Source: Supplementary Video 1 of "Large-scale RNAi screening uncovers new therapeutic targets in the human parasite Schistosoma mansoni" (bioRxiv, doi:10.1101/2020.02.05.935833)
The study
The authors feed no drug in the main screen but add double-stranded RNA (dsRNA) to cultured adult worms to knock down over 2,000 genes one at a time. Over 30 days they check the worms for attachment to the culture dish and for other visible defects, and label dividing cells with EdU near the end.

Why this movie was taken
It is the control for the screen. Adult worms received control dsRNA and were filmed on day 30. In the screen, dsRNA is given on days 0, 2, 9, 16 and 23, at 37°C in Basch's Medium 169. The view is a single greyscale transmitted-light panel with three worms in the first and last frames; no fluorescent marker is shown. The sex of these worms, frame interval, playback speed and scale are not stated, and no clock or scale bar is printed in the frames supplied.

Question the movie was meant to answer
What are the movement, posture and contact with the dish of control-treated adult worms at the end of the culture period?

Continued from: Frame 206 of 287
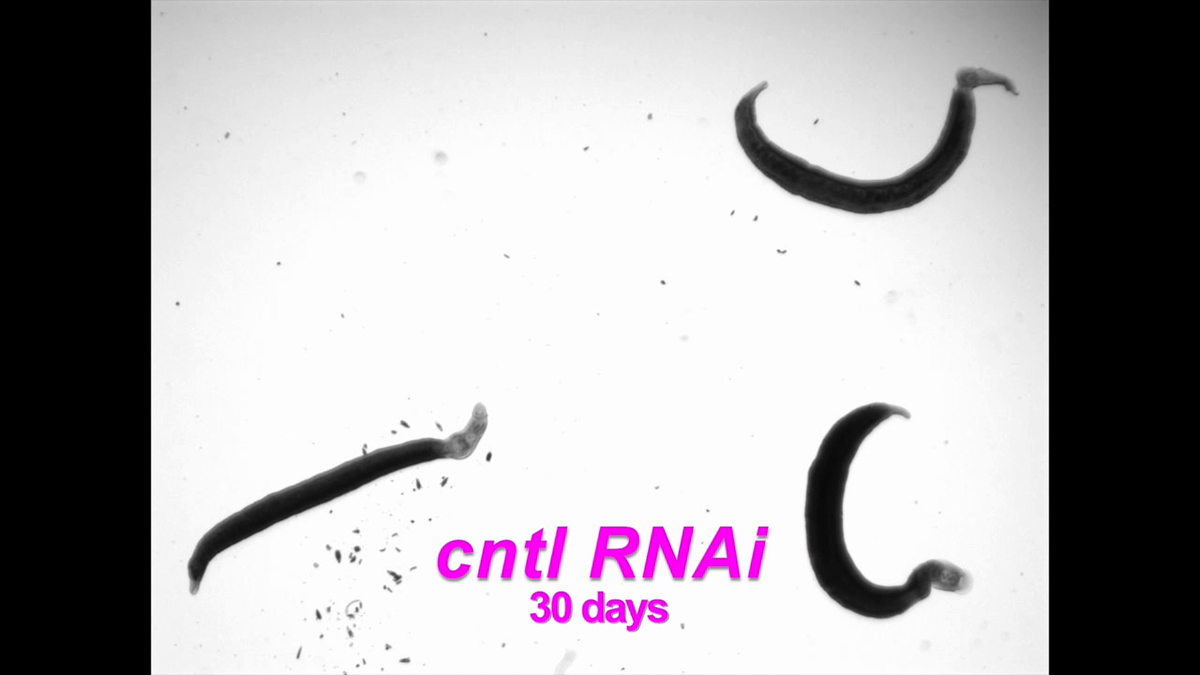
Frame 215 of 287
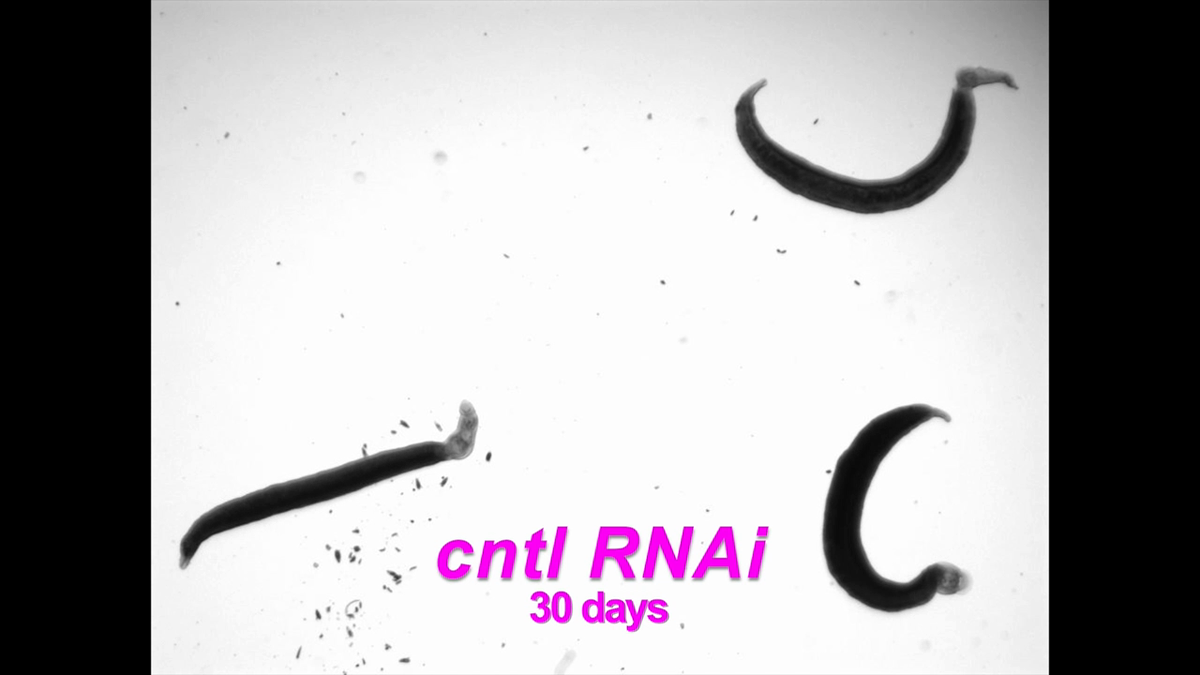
The curved worm's ventral sucker finishes its slide toward the oral sucker, and the trunk behind it catches up. The pale, flared tip still holds its place while the forebody shortens into a stubby knob. The ventral sucker region covers only about the last eighth of its slide and then halts near frame 211, with no further advance by the end. The halt could mean that it is gripping again, or only that the forebody cannot shorten further.

The larger movement is now in the trunk, which swings quickly midway and then slows. It has passed completely over the particle it had covered, leaving it exposed at the outer edge. The tail travels much farther than the ventral sucker, so inner-side longitudinal contraction is probably adding a tail sweep to the last of the tow.

The straight worm continues bending its forebody away from its former hook, and its tail sweeps the same way around an almost stationary ventral sucker. The coiled worm stays almost still, its tail hook maintained, until its forebody tip begins to lift at the very end.

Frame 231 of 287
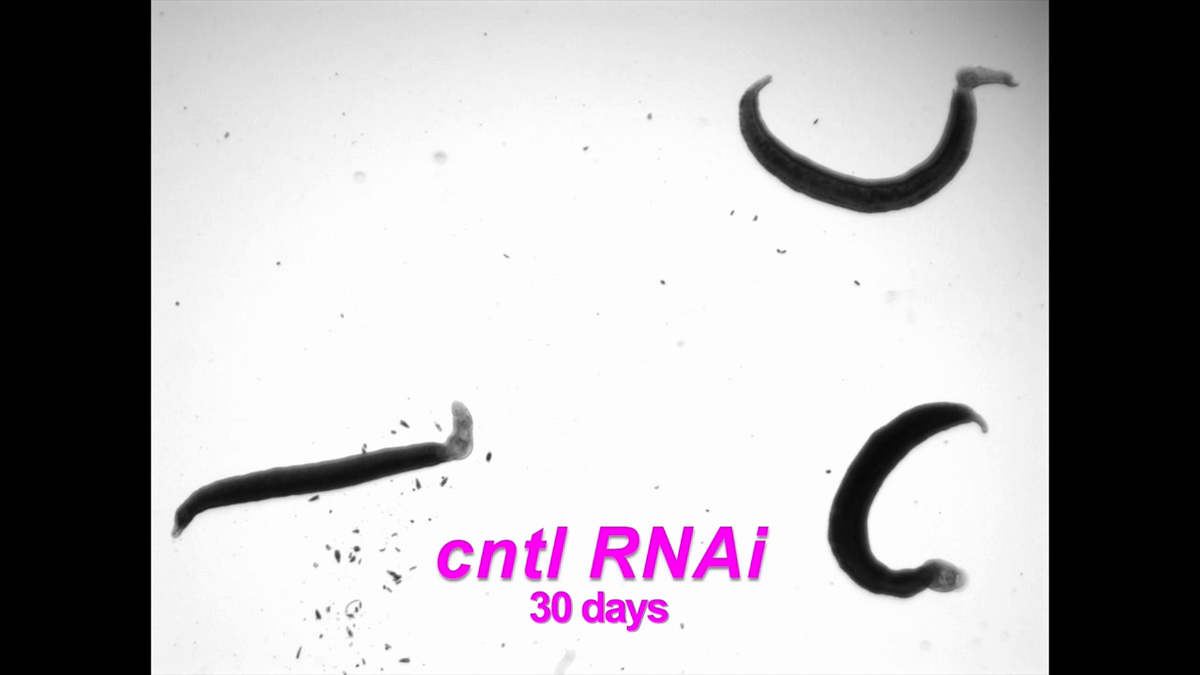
The curved worm's tow is over, and it turns to reshaping its trunk while its oral sucker still holds the same spot. The ventral sucker region shifts only slightly, even though the trunk moves strongly around it. At first the front of the trunk humps up against the stubby forebody, probably as longitudinal muscle there reaches its greatest shortening. Then the hump flattens and the trunk front backs away a little, as if that muscle were relaxing, while the forebody stays a stubby knob. The tail, almost still until then, sweeps outward past the head end while the front curve of the trunk shifts inward. The body thus partly straightens and rotates about its head region, probably by easing inner-side longitudinal tone. The ventral sucker may have re-gripped, but oral attachment alone could explain the fixed head.

The straight worm keeps bending its forebody and swinging its tail toward the same side, uncovering particles along the trunk's trailing edge, with its ventral sucker nearly fixed; its trunk shortens slightly further. The coiled worm lifts its forebody tip by about 10 degrees early on, then lets it sink a little, and draws its tail in very slightly.

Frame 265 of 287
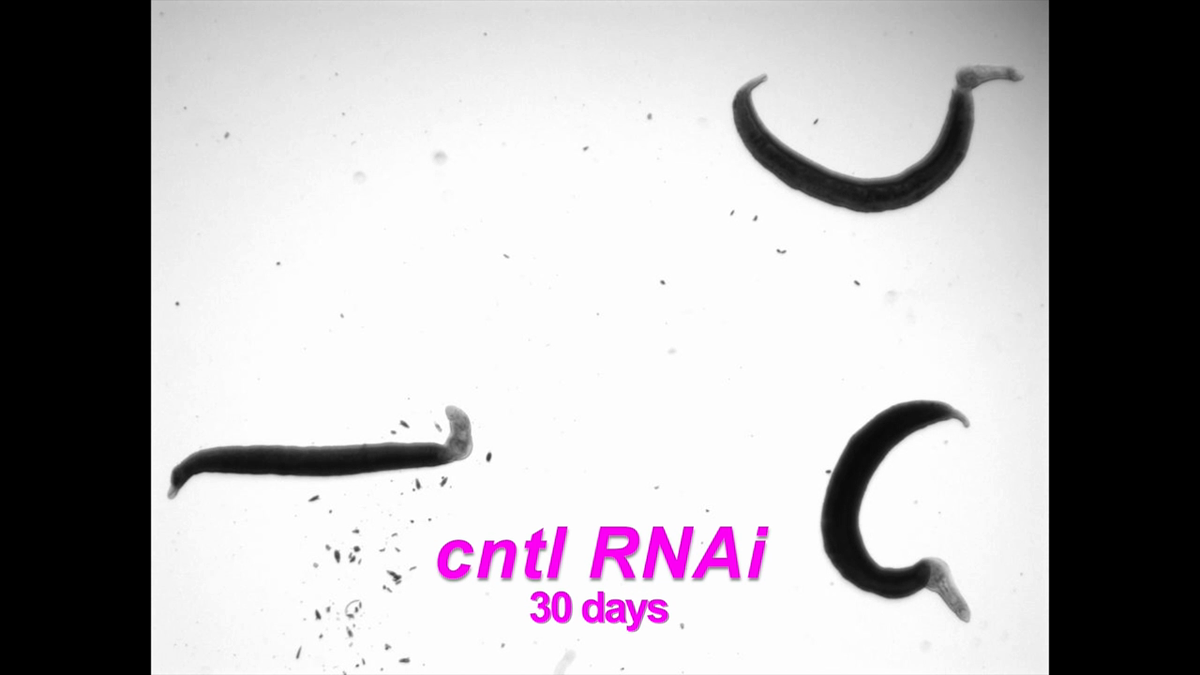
The curved worm completes its crawling step by releasing the oral sucker and reaching out again. Its forebody stays stubby at first, then the tip leaves the spot it had held, swings away from the trunk, and the forebody stretches into a longer, thinner probe. Circular muscles probably squeeze it out as longitudinal muscles relax. The base of the forebody hardly moves, so the ventral sucker has very likely re-gripped, supporting the handover left unproven earlier. The new reach has no clear flare, so fresh oral attachment is not shown. The tail edges outward a little further, then reverses as the trunk swings back over a stationary particle.

The straight worm keeps swinging its trunk around an almost fixed ventral sucker, while its forebody holds its bend; the tail slows slightly and the tail-end hook persists. The coiled worm lifts and extends its forebody slightly early on, then holds it, and resumes slow tail opening.

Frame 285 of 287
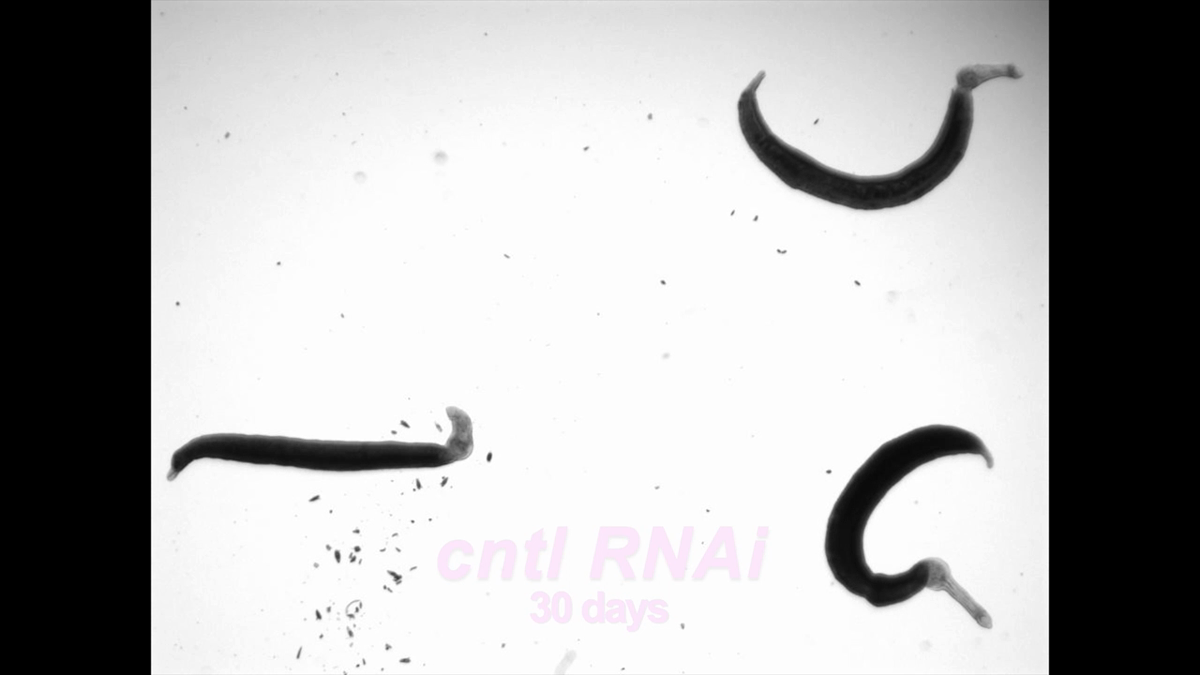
The curved worm finishes its reach and then draws its tail toward its head, while the base of its forebody stays put. The forebody stretches into a longer, thinner probe early on, as expected if circular muscles squeeze it, and then largely holds that length. Its tail sweeps steadily inward and the trunk bends more tightly just behind the ventral sucker, moving clear of the stationary particle on its outer side. Longitudinal muscle on the inner side of that bend is probably shortening. A fixed pivot under this moving trunk strengthens the case that the ventral sucker re-gripped, though no second pull follows.

The straight worm keeps its forebody bent and continues its slow tail sweep to the same side. The coiled worm unrolls its tail-tip hook, with its forebody nearly still.

At day 30, therefore, these control worms still probe, bend and appear to hold the dish, and one completed a two-sucker step.

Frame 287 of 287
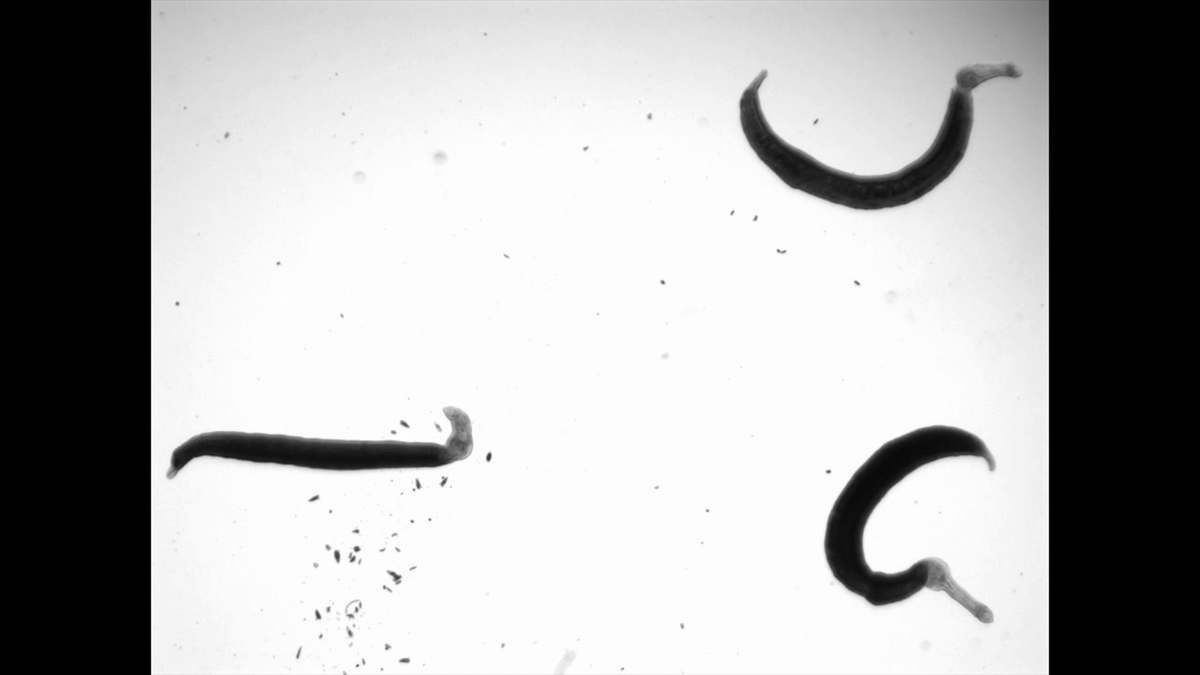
The worms barely change over these last two frames, so no new behaviour begins and the movie ends with their muscles still active. The curved worm swings its extended forebody slightly toward its tail side while the forebody base stays put, and its tail tip edges inward. This small probing movement fits one-sided longitudinal shortening around a ventral sucker that is probably still gripping. The straight worm continues its slow tail sweep with its forebody bend held, and the coiled worm's tail edges slightly inward with its forebody still.

For the control question, three worms at day 30 show flexible posture, independent head and trunk movement, and reversible bending, with no paralysis or sustained contracture visible. Their contact with the dish is inferred from fixed pivots and the one completed step, because suction itself cannot be seen from above. Without a known frame interval, these movements give no absolute speed for comparison with gene knockdowns.

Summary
Adult schistosomes move by setting layered body-wall muscles against a grip on the surface. Longitudinal fibres shorten and bend the body, circular fibres probably squeeze it longer, and the suckers provide the holdfasts. Times are frame numbers because the interval is unknown.

All three worms moved from the start, pivoting around nearly fixed ventral suckers. The coiled worm opened its ring into a U by about frame 112, with one brief reversal of its tail (about 19-37), and continued more slowly to 188; its tail tip then hooked in and later partly unrolled. The straight worm formed a hook (about 78-135) while its trunk lengthened by about 17% and narrowed, then reversed the bend, lost the extra length by about 248, and swept forebody and trunk the other way to the end. The curved worm kept swaying its forebody, at times only slightly, then flared its oral sucker region (about 170-188). Its ventral sucker slid toward that fixed tip (about 191-211) and stopped; the trunk went on swinging, the tip let go near 248, and the forebody stretched out again over a probably re-gripped ventral sucker. This was the only step seen.

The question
The movie answers it partly. Movement and posture are clear: at day 30, three of three worms bend reversibly, change forebody length and move head and trunk separately, without visible paralysis or sustained contracture (compare frames 1, 112, 188, 231 and 287). As a contrast, in the study's stk25 knockdown clip at day 13, dark-body outlines 40 frames apart overlap by 83-89%, against 45-47% here; the clips may differ in frame rate. Contact is well supported but indirect. Ventral suckers stay nearly fixed while bodies swing over stationary particles (frames 1-188), and the curved worm tows itself toward its oral sucker (191-211), then releases it (about 248). This fits other work, in which only 5-7% of untreated cultured males detached between 24 and 96 hours (PMC4055629). Suction itself is not visible, and resting weight or tegument adhesion could contribute to some fixed pivots. Three worms without a time scale or untreated worms cannot give speeds, attachment rates or proof that dsRNA has no effect.

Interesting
First, the curved worm's oral sucker flared well before its ventral sucker slid, and the ventral sucker stopped some 35 frames before the tip let go. This could mean that nervous control overlaps the two grips, freeing one sucker only once the other holds. I am fairly confident of the order, but it is one step, and the stop could simply be the limit of forebody shortening. Filming from below with contact-sensitive optics, over many steps, would test it.

Second, only one worm stepped, while the others stayed around one pivot and all moved with different timing. This could reflect spontaneous switching between probing and crawling, or lasting differences between individuals. Confidence is low; long timed tracking of many worms, alone and in groups, would separate these.

Third, dark, often spindle-shaped particles cluster beside the straight worm from frame 1. They could be eggs, regurgitated blood pigment or medium debris; their origin is a guess. In Basch's Medium 169, paired worms laid small, abnormal eggs after day 6 (PMC6505934), so irregular shape would not rule eggs out. Higher magnification, pigment assays and clean dishes holding single worms of known sex would identify them.

